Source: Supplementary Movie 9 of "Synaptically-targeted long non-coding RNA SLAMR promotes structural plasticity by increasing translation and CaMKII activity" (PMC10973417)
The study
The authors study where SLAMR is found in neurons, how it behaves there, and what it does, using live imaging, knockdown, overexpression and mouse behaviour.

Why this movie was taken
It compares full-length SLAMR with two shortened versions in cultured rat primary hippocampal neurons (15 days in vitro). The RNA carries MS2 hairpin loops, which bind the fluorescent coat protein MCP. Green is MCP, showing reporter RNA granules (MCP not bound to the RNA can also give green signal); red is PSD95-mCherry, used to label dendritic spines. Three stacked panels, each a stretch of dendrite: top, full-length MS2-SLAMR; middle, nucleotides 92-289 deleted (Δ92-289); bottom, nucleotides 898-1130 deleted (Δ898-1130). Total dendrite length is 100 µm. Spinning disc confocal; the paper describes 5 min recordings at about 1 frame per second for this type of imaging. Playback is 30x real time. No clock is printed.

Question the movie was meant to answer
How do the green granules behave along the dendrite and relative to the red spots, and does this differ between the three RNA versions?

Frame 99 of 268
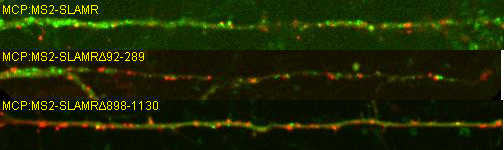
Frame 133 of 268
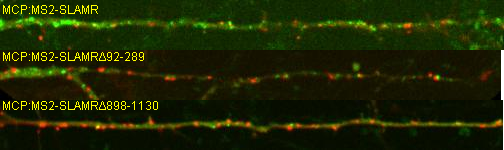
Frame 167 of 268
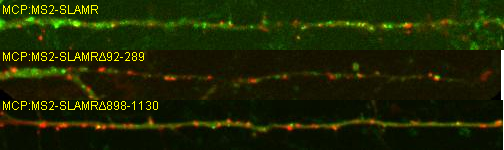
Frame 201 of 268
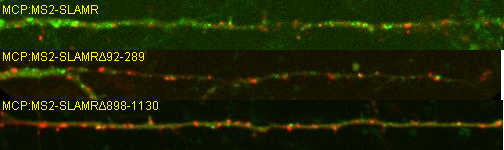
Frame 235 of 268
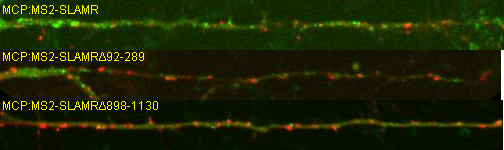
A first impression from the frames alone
A long full-length RNA clump resolves into two compact bodies, and the material bridging them refills and then clears. Frames: the clump is one elongated MCP mass at frames 133-145. By frame 161 its far part sits as a compact body over a PSD95 spot. MCP bridges the gap again at about 184-206, and the gap is mostly empty at 214-222, while both bodies hold nearly the same positions. Established: RNA granules can exchange, fuse and split. Inference: the bridge may be small granules shuttling between two reservoirs, or material resorbed into either body. A clump that divides and deposits one part at a synaptic landmark would be a local supply mechanism that the background does not describe. Crowded granules moving independently, or focus change, could look similar.

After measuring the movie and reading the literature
One RNA granule hops away from its neighbour
In one dendrite, what looked like an RNA clump dividing in two is mainly an already separate bright granule shifting about 1.5 micrometres in about 5 seconds, after which dim material in the gap flickers slightly and fades.

First, the limits: this is one event in one dendrite. Photoactivation, z-stacks and unclipped raw frames, which would separate fission, fusion and exchange from crowding, are not available.

The reader saw a long RNA clump resolve into two bodies, with a bridge that refilled and cleared. Two bodies do appear, but the history is simpler. The clump already held separate maxima at x=55-58, 62-72 and 74-78 in 11 of 11 averaged samples before the event, and in 98 of 127 single frames. At frames 152-156 the middle granule moved from x about 68 to about 76, some 1.5 µm in 5 s, onto a PSD95 spot already there. The gap lost 31-35% and the landing region gained 18-26% under five normalisations. Background and off-shaft PSD95 stayed steady. This is mainly displacement of a granule, not division of a clump. Against a pure hop, the landing region recovers only about 49-76% of the loss, and body 1 rises 4-11%.

The refill is weak: gap core +7% to +12.5%, wider gap -2% to +2.8%, and 16% of equal windows changed as much. A 2-3 px back-step of the parked body and a dim spot at frames 198-204 contribute. Clearing is firmer (core -23% to -27%), and body 1 gains 3-9% then in all five normalisations. That leaves absorption into body 1 possible. However, the core-body 1 anticorrelation turns positive after detrending, and pixels are clipped.

Landing on PSD95 is poor evidence of delivery: 44% of the dendrite lies within 0.6 µm of a red peak, and the granule was already within the paper's 2.5 µm docked limit.

Granule movements between resting places are visible in five of five other movies. Detector hits occur in 12 of 12 RNA panels there and none in the one MCP-alone panel, where injected hops of 0.75 times mean signal or more were found 30/30, but weaker ones only 6/30. It also counts wobble. The split-refill-clear sequence was not scored elsewhere.

The source counts docking and interrupted movement, and its S6H kymograph shows this step. The nearest independent paper opened, PMC6639396, reports pausing, docking and undocking for Rgs4. Verdict: an ordinary granule hop; cause and any exchange remain untested.

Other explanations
1) True fission of one mass, one part deposited at a synapse: about 5%. For: bodies touch at display resolution and dips shrink before the step. Against: separate maxima in 11/11 averaged samples; body 1 does not lose signal (5/5 normalisations).
2) Exchange between two reservoirs through a bridge: about 7%. For: during refill the core gains and body 2 loses 5-10% (5/5); during clearing body 1 gains 3-9% (5/5). Against: refill is within ordinary variation; body 2's loss is partly the 2-3 px back-step and box edge; body 1's gain matches anywhere from 28% (raw) to 104% of gap loss depending on normalisation; and the negative core-body 1 correlation (-0.41; -0.36 per-frame normalised) turns to +0.22 after slow trends are removed, so there is no frame-to-frame exchange signature.
3) Focus, drift or display artefact for the main step: about 1%. Background, body 1 and PSD95 stay put. Small later changes may include brightness variation: core correlates +0.38 with the distal dendrite.

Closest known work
PMC10973417 (source, opened): same dendrite in S6H, same movement classes; no split or refill described.
PMC6639396 (opened, passages; Rgs4 3'-UTR MS2 with PSD95, rat hippocampal neurons): nearest independent paper. Same: granules pause, reverse, dock and undock at synapses. Differs: other RNA.
PMC10946522 (opened; beta-actin and Arc): run-and-rest motion, 0.3 µm/s run threshold.
PMC10914971 (opened; BDNF): granules stop near spines after chemical LTP; warns of MCP-only aggregates at 22-24 h, a caution for clumps (here imaging was 12-20 h after transfection).
PMC13335923, PMC11275876: abstract openings only.
Left as new: nothing established; only the untested dim-gap exchange.

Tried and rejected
Focus, drift and duplicate frames for the main step. Green bleed-through making the 'yellow' spot: red at x71-80 does not rise with the green step (9078 to 8945). Back-step of body 2 as sole cause of the refill: core does not track x70-73 (r=-0.18). Exchange from the core-body 1 correlation: sign reverses on detrending. My earlier statement that raw body 1 is flat or falling at clearing: corrected; in the matched windows raw body 1 rises 3.2%. Detector counts as rates: rejected, wobble is counted.

